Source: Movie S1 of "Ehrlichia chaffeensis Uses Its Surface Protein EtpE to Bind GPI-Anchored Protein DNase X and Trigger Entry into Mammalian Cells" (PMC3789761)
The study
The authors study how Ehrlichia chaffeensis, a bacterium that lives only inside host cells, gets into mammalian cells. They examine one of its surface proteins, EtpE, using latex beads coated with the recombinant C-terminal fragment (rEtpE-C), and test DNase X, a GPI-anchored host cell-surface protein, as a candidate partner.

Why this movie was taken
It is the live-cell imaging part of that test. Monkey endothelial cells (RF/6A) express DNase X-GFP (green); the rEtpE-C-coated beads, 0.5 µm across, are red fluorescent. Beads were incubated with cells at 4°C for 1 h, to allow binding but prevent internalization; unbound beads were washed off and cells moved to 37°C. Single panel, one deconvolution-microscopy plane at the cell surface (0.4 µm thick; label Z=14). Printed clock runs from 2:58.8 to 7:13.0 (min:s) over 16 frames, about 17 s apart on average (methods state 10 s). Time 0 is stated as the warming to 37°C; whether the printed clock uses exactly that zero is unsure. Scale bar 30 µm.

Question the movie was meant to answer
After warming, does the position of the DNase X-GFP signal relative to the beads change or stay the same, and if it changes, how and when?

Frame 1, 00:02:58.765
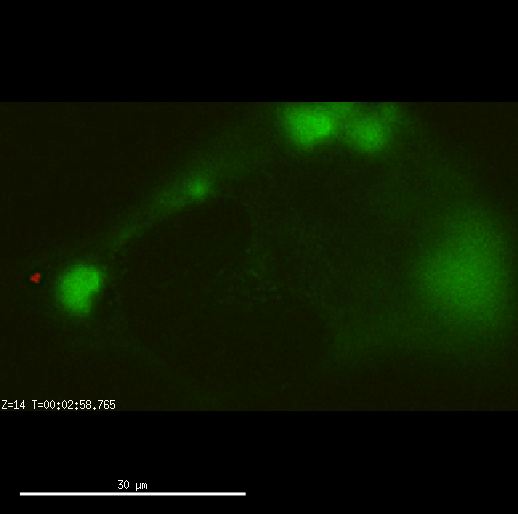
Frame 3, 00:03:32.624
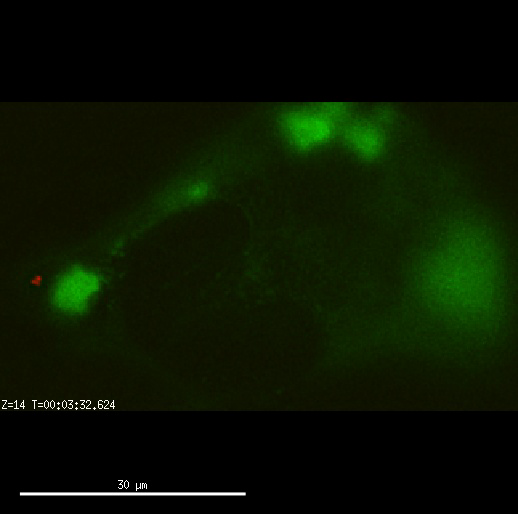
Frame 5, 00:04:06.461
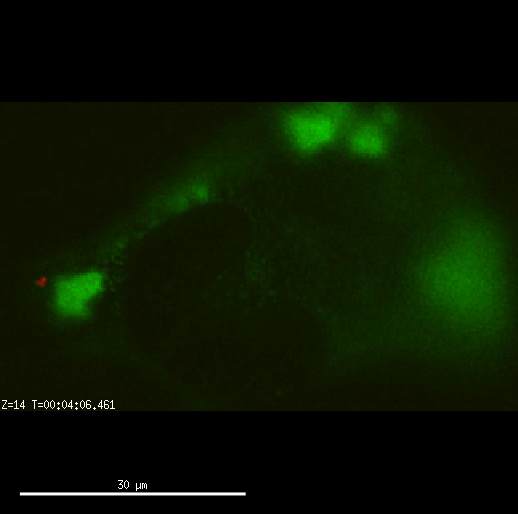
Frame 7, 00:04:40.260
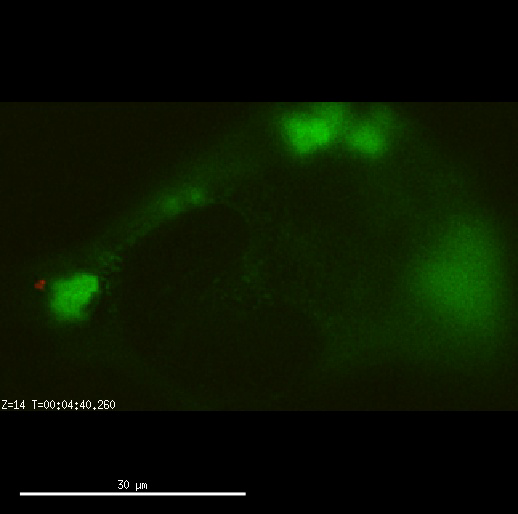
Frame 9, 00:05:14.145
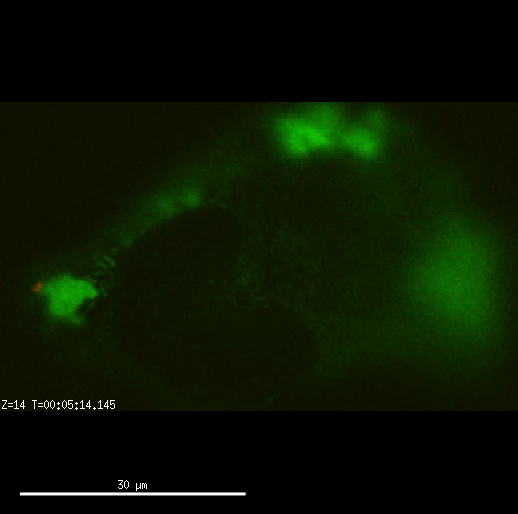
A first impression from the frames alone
The bound rEtpE-C beads travel steadily inward over the cell before any DNase X-GFP is detectable on them, then nearly stop once they reach the patch. Frames: measured against the nuclear outlines and distant patches, the clump comes inward by about 2-2.7 µm in all, at about 0.5 µm/min. The motion begins well before contact at about 5:14 and is small after 6:22. Established knowledge: retrograde actin flow carries surface-bound particles inward in other cells, and this speed lies in the lamellar range given in the notes. Inference: rEtpE-C may first hold the bead to a moving cortex through sparse DNase X or another partner, so the bead is delivered to a preexisting DNase X-rich site and the receptor is not drawn to the bead. The main alternative is beads stuck to glass while the cell advances under or past them. Beads and cell also share the drift along the margin, which fits stage drift as well as attachment.

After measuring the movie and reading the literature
Coated beads approach a waiting receptor patch
In one cell with one clump of bacterial-protein-coated beads, measured against the cell's own landmarks, the beads cover most of the distance to a receptor-rich patch that was already there, whereas the paper says the receptor moves to the beads; the movie cannot show whether the cell carried the beads or slid past them.

This rests on one clump of beads on one cell in one movie. The test that would decide the cause, motion against the glass, cannot be run: no object in view is known to be fixed to it. In the raw image the bead hardly moves in x (0.6 µm) while the cell shifts past.

The authors conclude that a DNase X-GFP patch about 3 µm away redistributes toward rEtpE-C-coated beads. The first reader saw the beads travel inward and nearly stop at the patch.

The inward travel is real in the cell's frame: 2.9 µm against the nucleus and 2.2-2.4 µm against more distant patches, along a nearly straight line. Bead and nucleus share frame-to-frame jitter (r = 0.92), so stage drift cancels. The bead moves about 1.6 µm before on-bead green clearly rises at frame 8, although a faint tether is not excluded.

The stop is not confirmed. Nuclear-frame speed falls only from 0.77 to 0.56 µm/min. Against the top patches it drops further, to 0.27, and it stops only against the patch itself, which is changing shape.

The useful result is how the gap closes. Over nine cell references and six thresholds, the bead contributes more than half of the closing in 54 of 54 settings before contact, 53 of 54 at merging and 48 of 54 by the end. These are analysis settings on one event, not repeats. The patch does spread: its near edge advances by up to 1-1.5 µm around and after contact, but its centroid shifts at most 0.63 µm. Fig. 5E,F uses raw frames without a cell landmark, so it shows approach but not receptor recruitment. Fixed-cell clustering with coated and not with uncoated beads is separate evidence for recruitment and is not challenged.

What moves bead relative to cell is untested. Rearward surface flow is only slightly favoured: the clump starts inside the faint margin, recedes from it, and has a speed within the lamellum range. A clump held by the glass while the cell advances fits nearly as well. Focus drift also alters patch sharpness and bead brightness.

Rearward carriage of beads and virus is known, faster and with controls. What is left as new is the cell-frame reading of this one EtpE-C clump; the group's 2015 follow-up could not be opened. Glass fiducials and uncoated beads on the same cells would decide the cause.

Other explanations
1. Clump held by glass or matrix while the whole cell advances past it, about 40%. For: raw bead x changes 0.6 µm while nucleus, patches and margin shift left; motion continues after contact; the growing bead-to-margin distance is equally expected. Against: needs cell translation of about 0.5-0.7 µm/min, brisk for a spread endothelial cell (general knowledge), and a shared 2 µm y shift that must be all stage drift. A blurred red object entering at lower right follows the cell's trend (r = -0.90; bead +0.57), but detrended values (-0.47 and -0.41) do not separate the two.
2. DNase X recruited to a still bead (authors' reading) as the main cause of closing in this movie, about 10%. For: the near patch edge advances up to 1-1.5 µm around and after contact; 1 of 54 settings at frames 9-11 and 6 of 54 at frames 14-16 give the bead half or less. Against: 0 of 54 before contact; centroid shift at most 0.63 µm; no rise in patch green.
3. A cell extension pulling the beads, about 5%. Fig. 4C,D shows filopodia-like extensions around beads on RF/6A at 2-8 h, but none can be resolved here.
4. Drift, focus or bleed-through producing the approach, under 5%. Drift cancels; focus still confounds patch edges, on-bead green and bead brightness.

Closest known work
Nearest: PMC5299216 (opened): 1 µm poly-lysine beads ride rearward on 3T3 lamellipodia at 46.6±23.3 nm/s (about 2.8 µm/min) with actin, with glass-fixed bead controls (2.7 nm/s). Same kind of motion; differs in ligand and cell, about four times faster, and has the controls missing here.
PMC2518865 (opened): HPV-16 pseudovirus carried along actin-rich protrusions at 2.2 µm/min by retrograde flow before entry; same idea for a pathogen, inhibitor-tested.
PMC2535565 (opened): lamellum flow 0.05-2.5 µm/min, brackets this speed.
PMC3789761 (source, opened): same movie, convergence credited to receptor redistribution.
PMC8834651 (opened) and PMC7175088 (opened): EtpE-C, DNase X, CD147, N-WASP and actin; no bead transport in passages read.
PMC3004962 (search abstract only): Ehrlichia moved through macrophage filopodia.
PMC4631803 (the group's 2015 EtpE/N-WASP paper): could not be opened, so prior reporting there is not excluded.
Left as new: only the cell-frame reading of this one EtpE-C bead clump and its speed; flow itself is not shown.

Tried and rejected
Stopping at the patch: only modest slowing on nuclear references; apparent stop only on the deforming patch template. Red object as glass fiducial: detrended correlations do not discriminate. Green speck at the lower margin: moves about -21 px in x and +21 px in y with the lower cell, so no fiducial. Single rigid alignment: landmarks differ by up to about 7 px in x (1 µm), so nine references were compared. First template search clipped at 14 px, redone wider. On-bead green after contact as proof of receptor binding: patch haze and focus change overlap it.

